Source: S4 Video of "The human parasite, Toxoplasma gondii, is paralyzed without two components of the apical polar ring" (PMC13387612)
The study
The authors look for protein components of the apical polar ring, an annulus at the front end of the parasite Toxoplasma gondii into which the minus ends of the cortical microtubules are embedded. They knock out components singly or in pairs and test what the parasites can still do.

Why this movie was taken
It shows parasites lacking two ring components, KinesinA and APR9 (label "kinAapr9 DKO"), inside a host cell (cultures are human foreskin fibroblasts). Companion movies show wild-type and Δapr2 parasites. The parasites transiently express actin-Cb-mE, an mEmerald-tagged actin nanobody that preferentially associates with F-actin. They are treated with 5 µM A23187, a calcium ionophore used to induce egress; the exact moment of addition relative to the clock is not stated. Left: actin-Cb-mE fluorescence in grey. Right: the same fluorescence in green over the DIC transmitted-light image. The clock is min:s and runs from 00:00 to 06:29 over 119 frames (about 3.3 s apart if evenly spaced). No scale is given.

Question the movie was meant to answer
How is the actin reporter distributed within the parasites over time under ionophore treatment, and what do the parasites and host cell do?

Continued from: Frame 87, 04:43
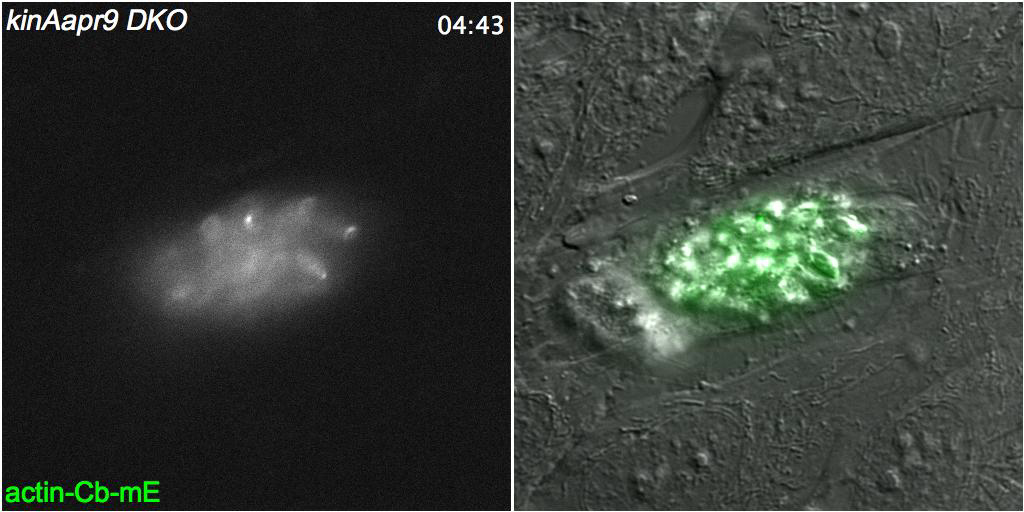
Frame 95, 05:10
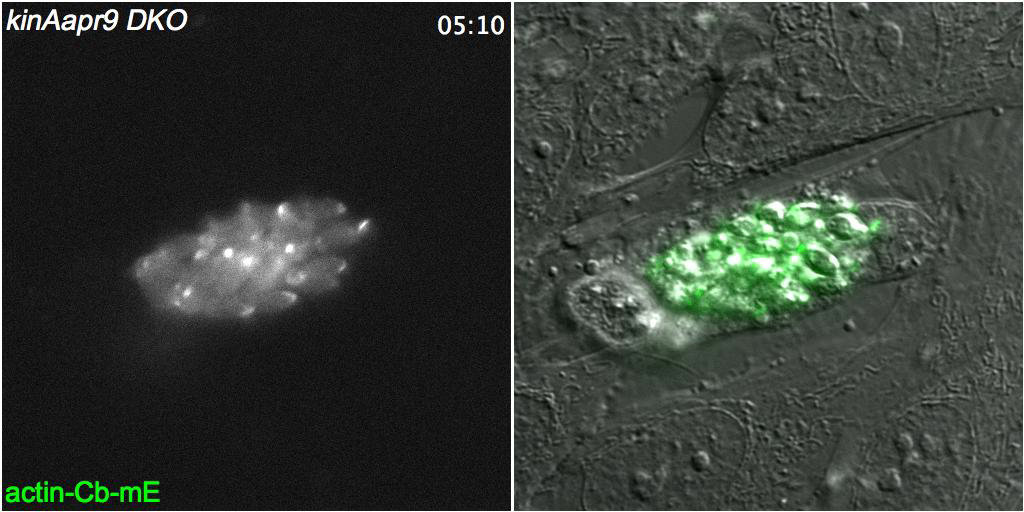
The double-mutant parasites remain polarized and stalled, and stepping through the vacuole's depth now shows how stable that state is. From 04:53 to 05:00, while focus holds steady, the actin-Cb-mE tips along the outer flank and the central foci do not move, and the spindle-shaped parasite near the far end keeps its place and neighbours. Seven seconds is short, but a parasite gliding at typical Toxoplasma speeds would have moved visibly. By 05:10 the nuclear-facing, central and opposite-end foci lost at 04:43 are back in much the same arrangement, so those actin accumulations probably persisted out of focus. Ongoing filament turnover within each focus is still possible.

The host's refractile patch shrinks as the nuclear border sharpens, then spreads again by 05:06–05:10 as focus shifts, so its changes here are no evidence of cytoplasmic activity. The changes between 03:27 and 04:00 came at steady focus and still suggest that the damaged cytoplasm remodels. No parasite exits.

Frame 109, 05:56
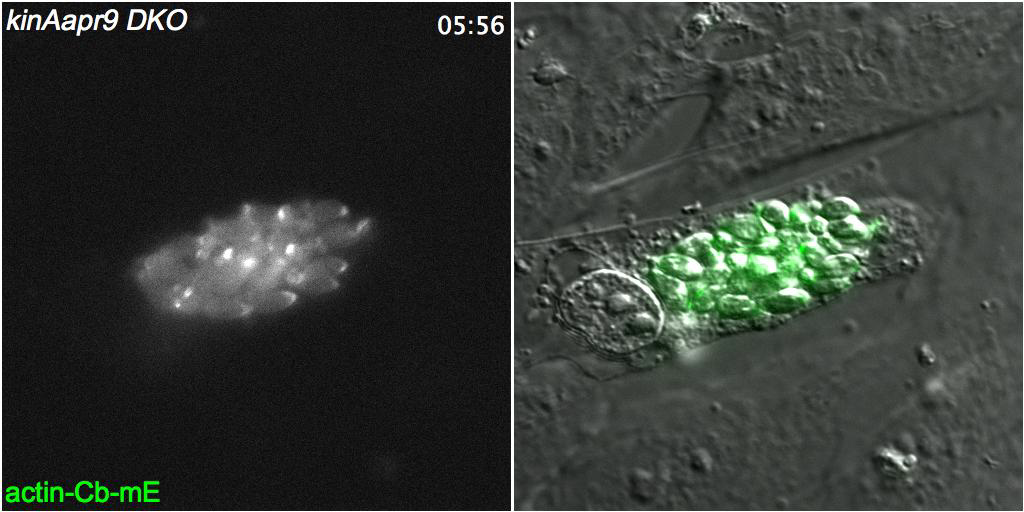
The double-mutant parasites keep actin-Cb-mE at single ends but still do not leave. With focus steady from 05:16 to 05:56, the nuclear-facing, central and opposite-end foci hold their places, and the plump parasites keep the same neighbours. Forty seconds without a rearward sweep or gliding is better evidence for stalled motility than the earlier, shorter steady stretch, although filaments could still be turning over within each focus.

The host cytoplasm between nucleus and vacuole, by contrast, is active: its refractile patch spreads, brightens by 05:39, fades by 05:49, and a hazy bulge protrudes there by 05:56. Focus is stable, so this is real movement. The reporter haze does not yet rise with the bulge, so it could be a bleb of the injured cell or the earlier protruding body returning.

A refractile body away from the host carries a very faint reporter-channel glow by 05:56. It came into view out of focus and drifted in, and other such bodies have drifted through the field since about 01:35. It could be autofluorescent debris or a parasite from elsewhere; no path links it to this vacuole.

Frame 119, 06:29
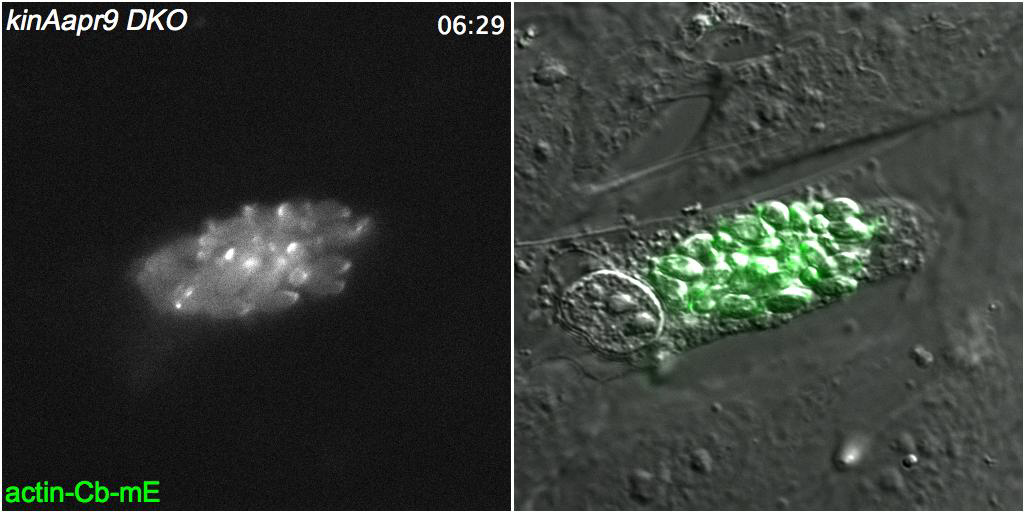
The double-mutant parasites still inside the vacuole remain polarized but stalled: actin-Cb-mE stays at the same single ends, with no rearward sweep, and these cells keep their neighbours.

At the host edge, a body protrudes again from the gap beside the nucleus. The hazy bulge becomes compact and narrow by 06:16, then swings toward the nucleus and fades by 06:29, while the refractile patch behind it dims. The actin-Cb-mE glow roughly doubles from 05:49 to 06:13, follows the body and falls again. This repeats the pivoting seen around 02:05, from nearly the same base, and makes simple host blebbing without reporter unlikely. One parasite may be partly out and held there, moving but not progressing; a bleb filled with leaked reporter remains possible.

Away from the host, the refractile body changes orientation, passes in and out of focus and moves away from a bead that stays put. Floating debris would tumble like this, and so would a loose parasite carried by the medium; since it drifted in from outside, it says nothing about exit from this vacuole. Collective egress has not occurred by the end of the movie.

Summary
Toxoplasma normally leaves its host when calcium triggers microneme secretion and an actomyosin motor. FRM1 assembles F-actin at the conoid, and myosins carry it rearward. This movie tests that system in parasites lacking KinesinA and APR9.

At 00:00 the parasites fill one vacuole, and actin-Cb-mE is diffuse with central streaks. Between 00:06 and 00:19 it gathers into caps, which tighten into compact foci by 00:36. By 01:02 outward-facing tips mark much of the vacuole margin. Several flank tips last until about 04:00, and central foci hold through a steady-focus stretch from 05:16 to 05:56. Focus changes near 00:59, 01:28, 03:20 and 04:04–05:13 explain many apparent gains and losses.

The parasites are not wholly inert. The nuclear-side corner of the group loses about half its signal by 00:42, and two far-end parasites reorient between 01:38 and 01:55, but most keep their neighbours. The host deteriorates from 00:13: its cytoplasm becomes vesicular and its nuclear outline sharpens. A reporter-bearing body protrudes beside the nucleus and pivots at 01:48–02:12, 02:28 and 05:56–06:29. The group is still in place at 06:29.

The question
The movie answers this largely. The reporter moves from a diffuse pattern (00:00) to foci at cell ends (00:19–01:02), and many foci persist for minutes without a visible rearward sweep (03:11, 05:16–05:56). The host is damaged, but collective egress does not occur by 06:29.

The companion movies show what is missing: wild-type foci brighten at the rosette centre by about 00:49 and the parasites disperse from 00:57, and Δapr2 parasites disperse by about 01:36. In wild type the accumulation is basal (PMC9436145). The double mutant's outward tips are therefore probably apical, but its central foci could be basal, no conoid is resolved, and the narrow shape of an end does not decide. The time of A23187 addition is not given, so delays cannot be compared.

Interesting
Actin accumulation and exit appear uncoupled. F-actin may assemble apically but fail to move rearward, or the motor may lack adhesion. Other mutants separate these steps: Δakmt parasites mostly lack basal accumulation and stay in formation after host lysis, whereas Δpcr2 parasites accumulate actin basally yet stutter (PMC9436145). I am confident of the stall, less so of the cause. Photobleaching foci beside an apical marker, together with microneme secretion assays, could help.

The host deteriorates while the parasites remain inside. In the companion dye-entry movie, DAPI enters the nucleus of a host carrying the double mutant, more slowly than with wild type, so lytic secretion is probably weakened or delayed rather than absent. That is one vacuole per strain, and A23187 may add injury directly; perforin-deficient parasites would help.

The pivoting body beside the host nucleus could be one parasite partly out and held at its base, or a bleb with leaked reporter. I lean toward the parasite, with modest confidence. Fast z-stacks with a parasite surface marker and a host membrane dye would decide.

